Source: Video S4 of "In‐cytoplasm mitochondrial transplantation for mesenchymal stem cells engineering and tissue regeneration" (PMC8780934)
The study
The authors isolate mitochondria from human adipose-derived mesenchymal stem cells (ADSCs) of a 40-year-old donor, add them to cultured ADSCs from a 74-year-old donor, and test how the recipient cells respond.

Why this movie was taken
It is one of a series of live high-content recordings at different mitochondrial doses (none, low, moderate, high). This is the high dose, 18.5 µg/ml per 10,000 recipient cells, as printed on the title card. Red: added donor mitochondria (MitoTracker Red CMXRos). Green: the recipient cells' own mitochondria (MitoTracker Green FM). Blue: recipient nuclei (Hoechst 33342). Recipient cells were serum-starved for 2 h beforehand. 20x objective; images every 15 min during a 12 h incubation. Text cards are overlaid; one reads "Merged chanel (Red + Green)", so other parts may show single channels, and the imaging period may be replayed (unsure). No clock or scale bar is visible in the two frames checked.

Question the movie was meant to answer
Where is the red signal relative to the recipient cells, and do the red and green signals change over time at this dose?

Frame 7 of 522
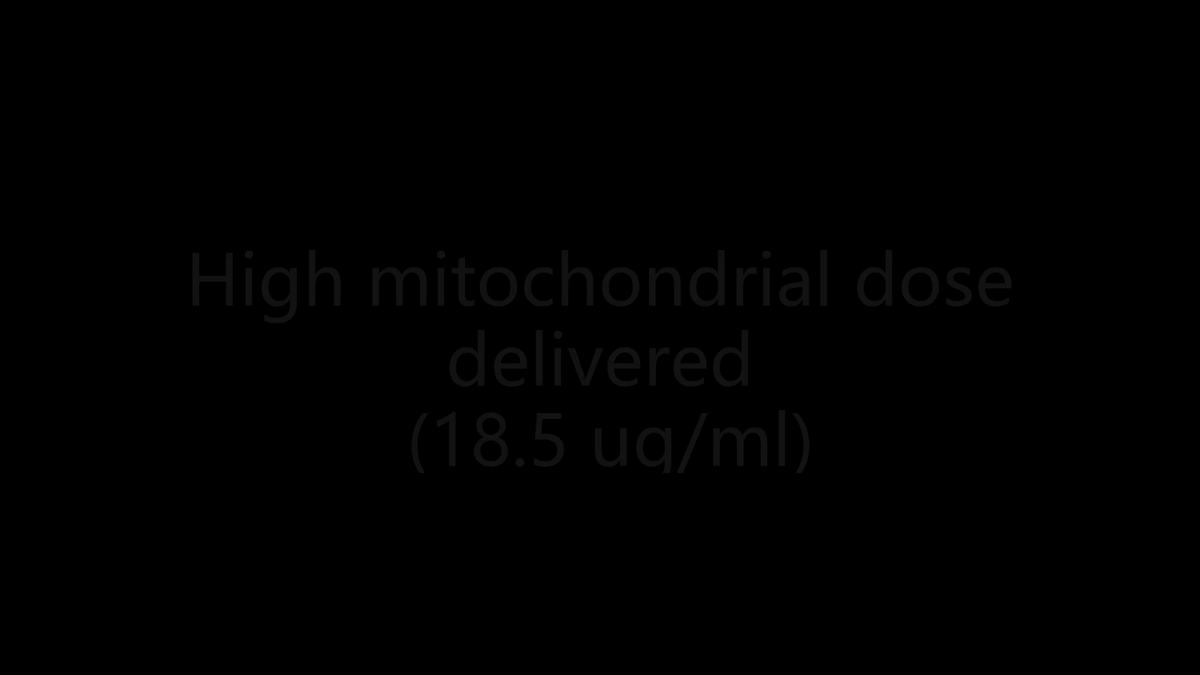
The system is a culture of adipose-derived mesenchymal stem cells from a 74-year-old donor, about to meet mitochondria isolated from a 40-year-old donor's cells. In such spread, adherent cells, mitochondria normally form a network around the nucleus that makes ATP, buffers calcium and is continually remodelled by fusion, fission and mitophagy; with age this network often becomes less efficient. Free mitochondria can stick to the cell surface and, in other cell types, enter by macropinocytosis or related endocytosis. Once inside, they may escape into the cytoplasm and join the host network, or be degraded in lysosomes.

MitoTracker Red CMXRos marks the donor organelles, loading according to membrane potential and then largely held by thiol binding. MitoTracker Green FM marks the host mitochondria, and Hoechst the recipient nuclei. The test is whether donor signal settles on or in the cells, and whether either signal changes over 12 h. Overlap alone will not prove fusion, because dye can leak to host mitochondria and a 20x objective cannot separate surface-bound from internalised organelles.

The system's state is not yet visible: this frame carries only the title naming the high dose, 18.5 µg/ml, so it gives no evidence of binding, uptake or the cells' condition.

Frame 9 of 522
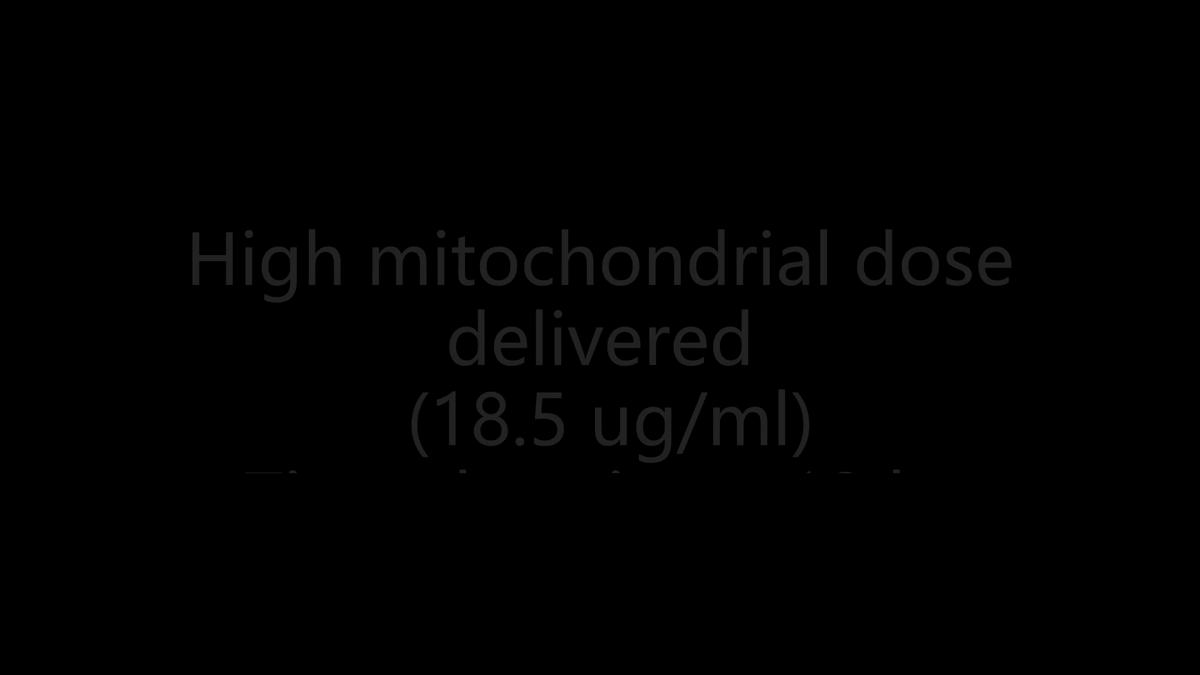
The recipient stem cells and donor mitochondria are still not in view. The title card is only fading in and scrolling, so this interval carries no culture time and says nothing about binding, uptake or either MitoTracker signal.

A further title line is just emerging and is not yet readable, though it probably states the 12 h incubation. That window matters for what the cells could reveal: in other cell types, particles attach and are engulfed within minutes to hours, while lysosomal breakdown or mixing with the host network usually takes hours. Images every 15 min should therefore follow the build-up and redistribution of donor signal, but would miss individual engulfment or fusion events, which can finish between two images. The 2 h serum starvation beforehand has probably also shifted the recipients' growth-factor signalling and metabolism, so their starting state may not be that of fully fed cells.

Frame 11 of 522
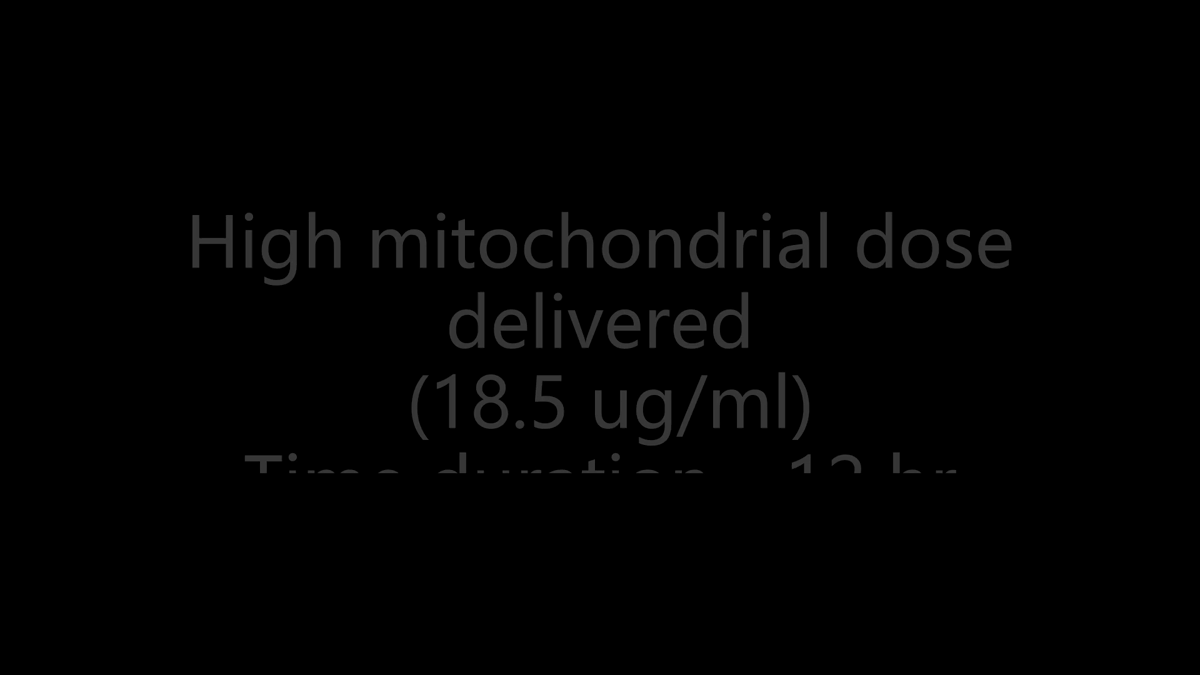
The recipient stem cells and donor mitochondria remain out of view, so this interval shows no biology and no culture time has passed. The emerging title line now reads "Time duration – 12 hr", which confirms the window that the last note could only guess at.

Twelve hours is probably shorter than one division cycle for most stem cells from a 74-year-old donor, since such cells usually proliferate slowly, and serum starvation would slow them further. Any change in donor signal per cell should therefore reflect binding, uptake, degradation or dye loss more than dilution between daughters. Isolated mitochondria also face a clock of their own: outside a cell they meet high extracellular calcium and lack a steady cytosolic supply of substrates, so in other work they tend to lose membrane potential and integrity over hours. Donor organelles taken up late may thus be less functional than those taken up early.

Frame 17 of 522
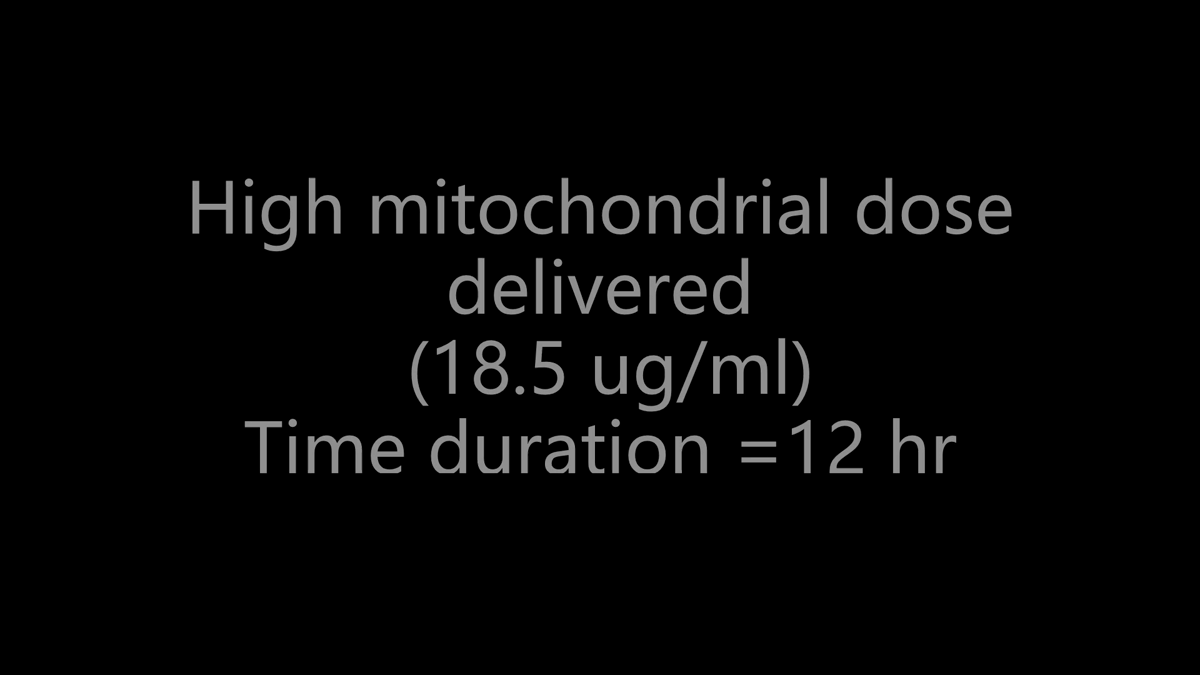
The recipient stem cells and donor mitochondria are still out of view. Only the title card has changed, so nothing about binding, uptake or either MitoTracker signal can be read yet. The last line is now legible as "Time duration =12 hr", which corrects the dash quoted earlier but leaves the window the same.

The card's word "delivered" can safely be taken only as the dose added to the culture, not the amount the cells took in. At a high dose, more donor organelles settle onto each cell, but membrane attachment and endocytic capacity are finite, so uptake per cell may level off while the surplus stays on the surface or the dish. A heavy load could also burden lysosomes, and damaged mitochondria can release DNA and other danger signals that provoke inflammatory responses in other cell types. Whether these old-donor cells saturate or become stressed remains to be seen.

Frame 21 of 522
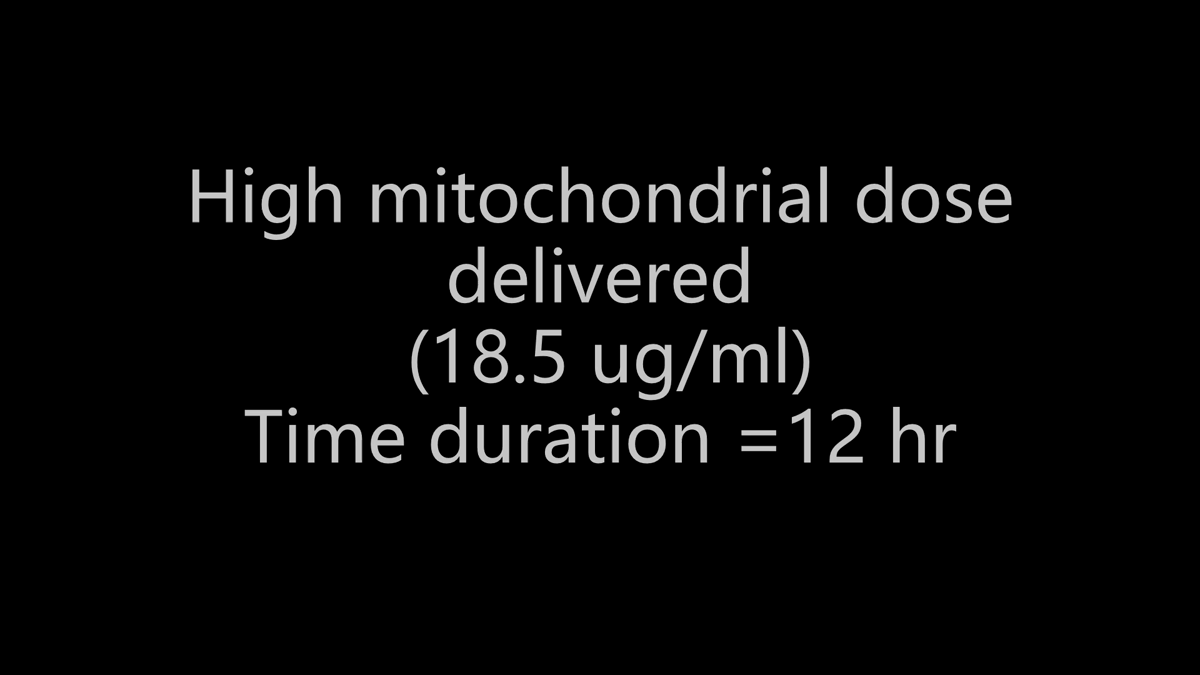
The recipient stem cells and the donor mitochondria are still not in view. The title card has only become brighter with the same wording, so no culture time has passed and nothing can be said yet about attachment, uptake or the state of the host network.

One point will matter when the cells appear. In other work, MitoTracker Green FM binds mitochondrial proteins and follows mitochondrial mass more than membrane potential, though its signal is not fully independent of potential. A later rise or fall in host signal would therefore not by itself show that the old-donor cells' mitochondria had become more or less active. It could come from a change in mass, movement of the network toward or away from the nucleus, cell rounding, or loss and bleaching of the dye over 12 h.

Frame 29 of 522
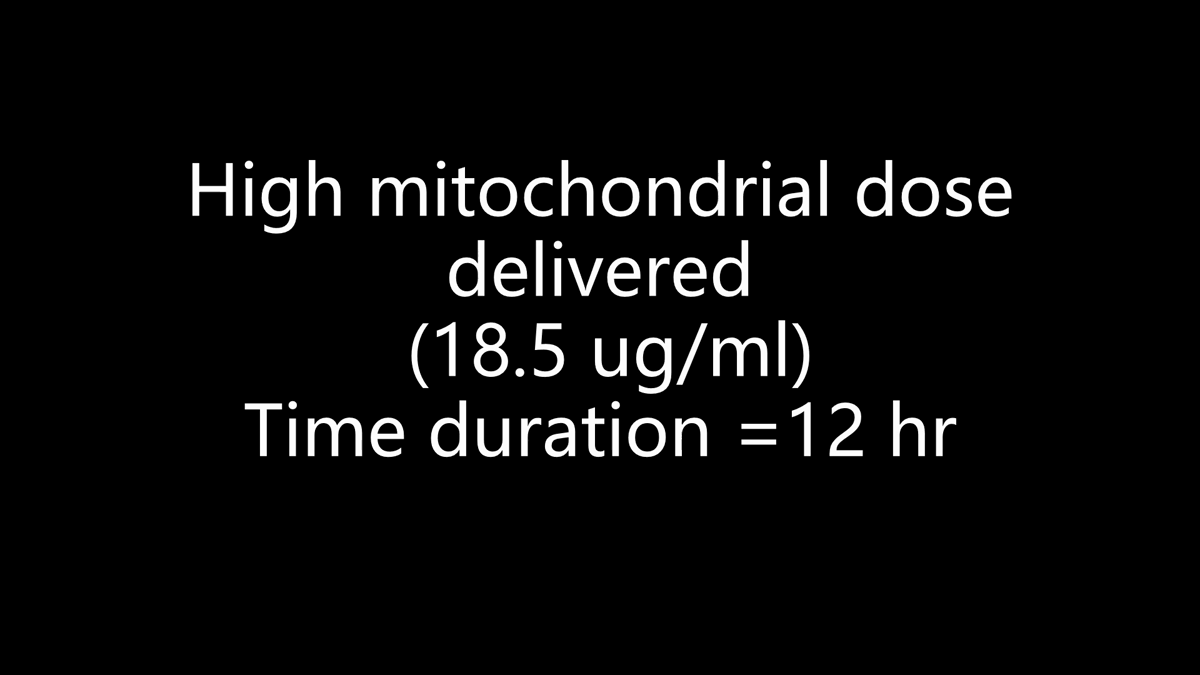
The recipient stem cells and donor mitochondria are still out of view: the title card has only reached full brightness with the same wording, so the system shows no change and no culture time has passed.

The donor label needs the same caution as the host label. CMXRos enters mitochondria according to their potential at the time of staining, but much of it then stays bound to protein thiols. Donor organelles could therefore lose their potential, or be enclosed in lysosomes, and still carry signal for some time. Persistent donor signal in or on the old-donor cells would show that labelled material remains there, not that it is respiring or has joined the host network.

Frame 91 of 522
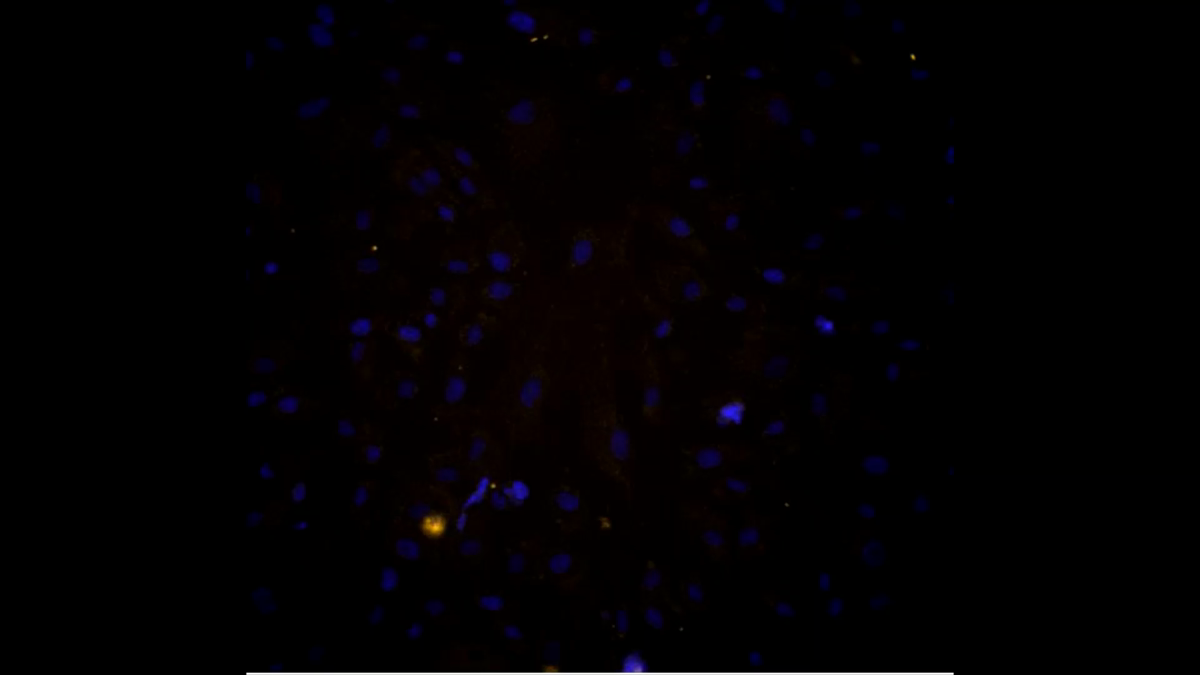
The old-donor stem cells now come into view as a spread, adherent population of more than a hundred separate, mostly smooth oval Hoechst-stained nuclei. A faint, hazy halo of donor label surrounds some nuclei, so donor material is probably already associated with recipients, but this first view cannot separate attachment from uptake or dye transfer. The label keeps the same tint in weak and bright places, as a single display channel would, so this view gives no evidence about host mitochondria. The weak label belongs to the image itself, so light donor loading or soft focus could explain it.

The strongest donor signal sits in a rounded body and a few scattered specks. These are probably clumped donor organelles, or dying cells and debris that hold much donor dye, rather than fused networks. A few bright, irregular Hoechst clumps may be condensed nuclei of dying cells, but with no earlier view, the dose cannot be blamed.

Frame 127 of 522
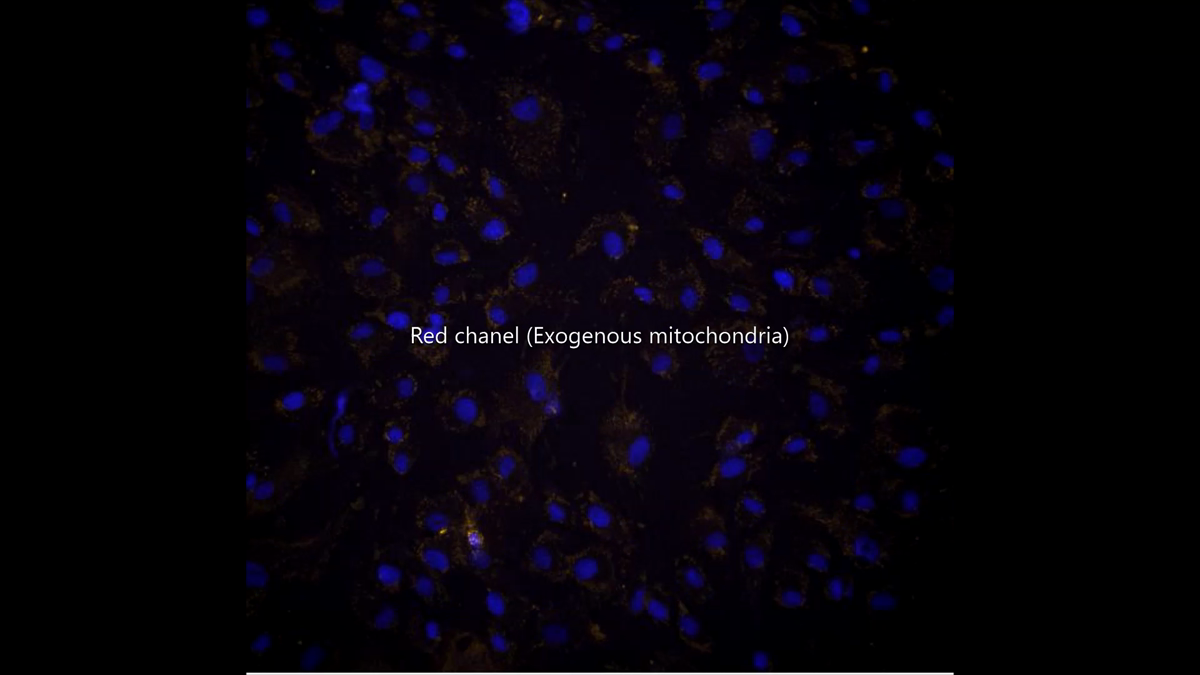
The old-donor stem cells come to carry donor label in almost every cell, as granules around the nucleus that thin out into the spread cytoplasm. The card names this as the donor channel. Label around the nuclei rises to nearly twice its first level and resolves from haze into many separate granules, which fits donor organelles accumulating on or in the cells, although dye passing into host mitochondria would give the same pattern. Hoechst signal rises too, so improving focus or continued staining probably explains part of the gain.

The bright rounded body shrinks and reveals Hoechst signal, which supports a dying cell or its remnant, laden with donor dye, over a pure organelle clump. A condensed Hoechst fragment arrives beside the nucleus of a large cell already carrying a bright patch of donor label, comes to rest there and then dims. The cell may be engulfing it, as stem cells can do elsewhere, and could gain donor dye that way, though it may only be stuck there. Most nuclei stay smooth and oval, so there is no sign of widespread death.

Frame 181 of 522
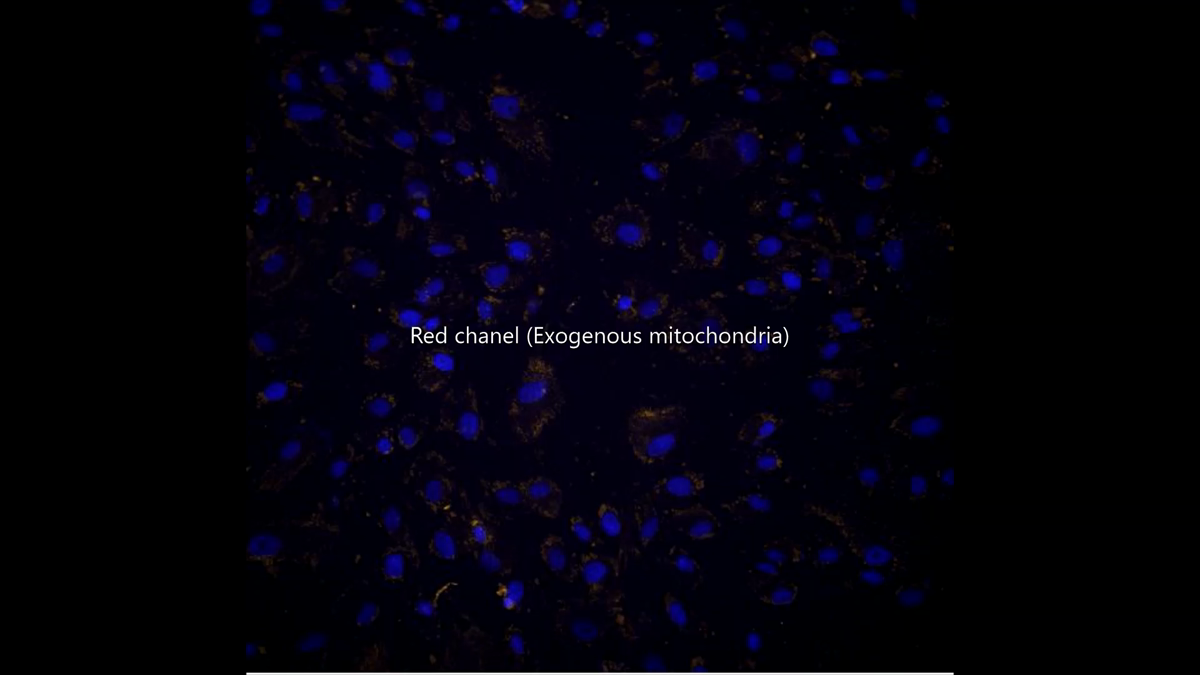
The old-donor stem cells gather donor label from a fine haze into coarser, separate granules around their nuclei. In one of two large cells near the centre, the label shifts from a broad spray to a band along one edge of the cytoplasm and a rim near the nucleus. This fits motor-driven transport along microtubules with clustering of endosomes or lysosomes, though labelled mitochondria reshaped with the cell would look similar.

Granule contrast climbs by about half through most of the interval and drops only in its last image, where the background falls as well. A gradual gain is therefore supported, although sharper focus may contribute, and the last drop is probably an imaging fluctuation, as is a one-image Hoechst dip earlier.

One recipient in the lower part of the field divides: it rounds up, its Hoechst signal condenses into a bar, and two sets of chromatin then separate within about an hour if playback is even. Donor granules ring the dividing cell and end up around both daughters, so they travel with the cell, most simply as contents inside it.

The Hoechst fragment on the other large cell shrinks to a small donor-positive dot, which favours engulfment and digestion but does not prove it. A bright curved strand and clumps appear near another nucleus, probably debris or aggregated organelles. Most nuclei stay intact.

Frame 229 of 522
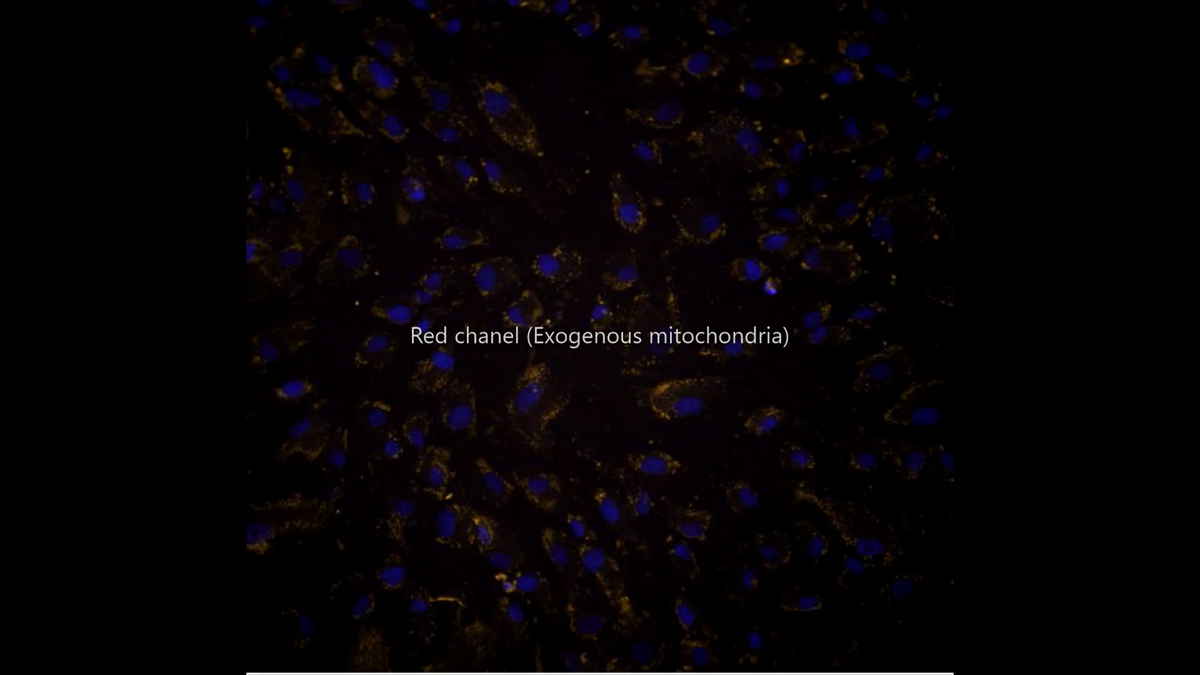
The old-donor stem cells are polarising and crawling, and the donor-labelled granules reorganise along each cell's axis. In the large cell with the banded label, the band lengthens into an arc around one side of the nucleus as the cell stretches and moves sideways. Its large neighbour narrows, extends a thin process and loses its broad spray. Neighbouring cells move different distances, so this is migration rather than field drift, and the typical nuclear step falls by about 40% over the interval, so the population is slowing. Because the granules move and reshape with the cells, much of the label is probably inside them, carried along microtubules, though surface-bound material could also be dragged.

The granules look brightest in the last image, where Hoechst dims and background rises, so that last gain in donor label is uncertain.

The small donor-positive dot by the neighbour's nucleus persists, so digestion is not complete. In a touching pair elsewhere, one broad nucleus turns between the last two images into a compact, very bright Hoechst body with donor label along it. That cell is rounding up and probably dying, although a mitotic cell cannot be excluded without an outcome; most nuclei remain intact.

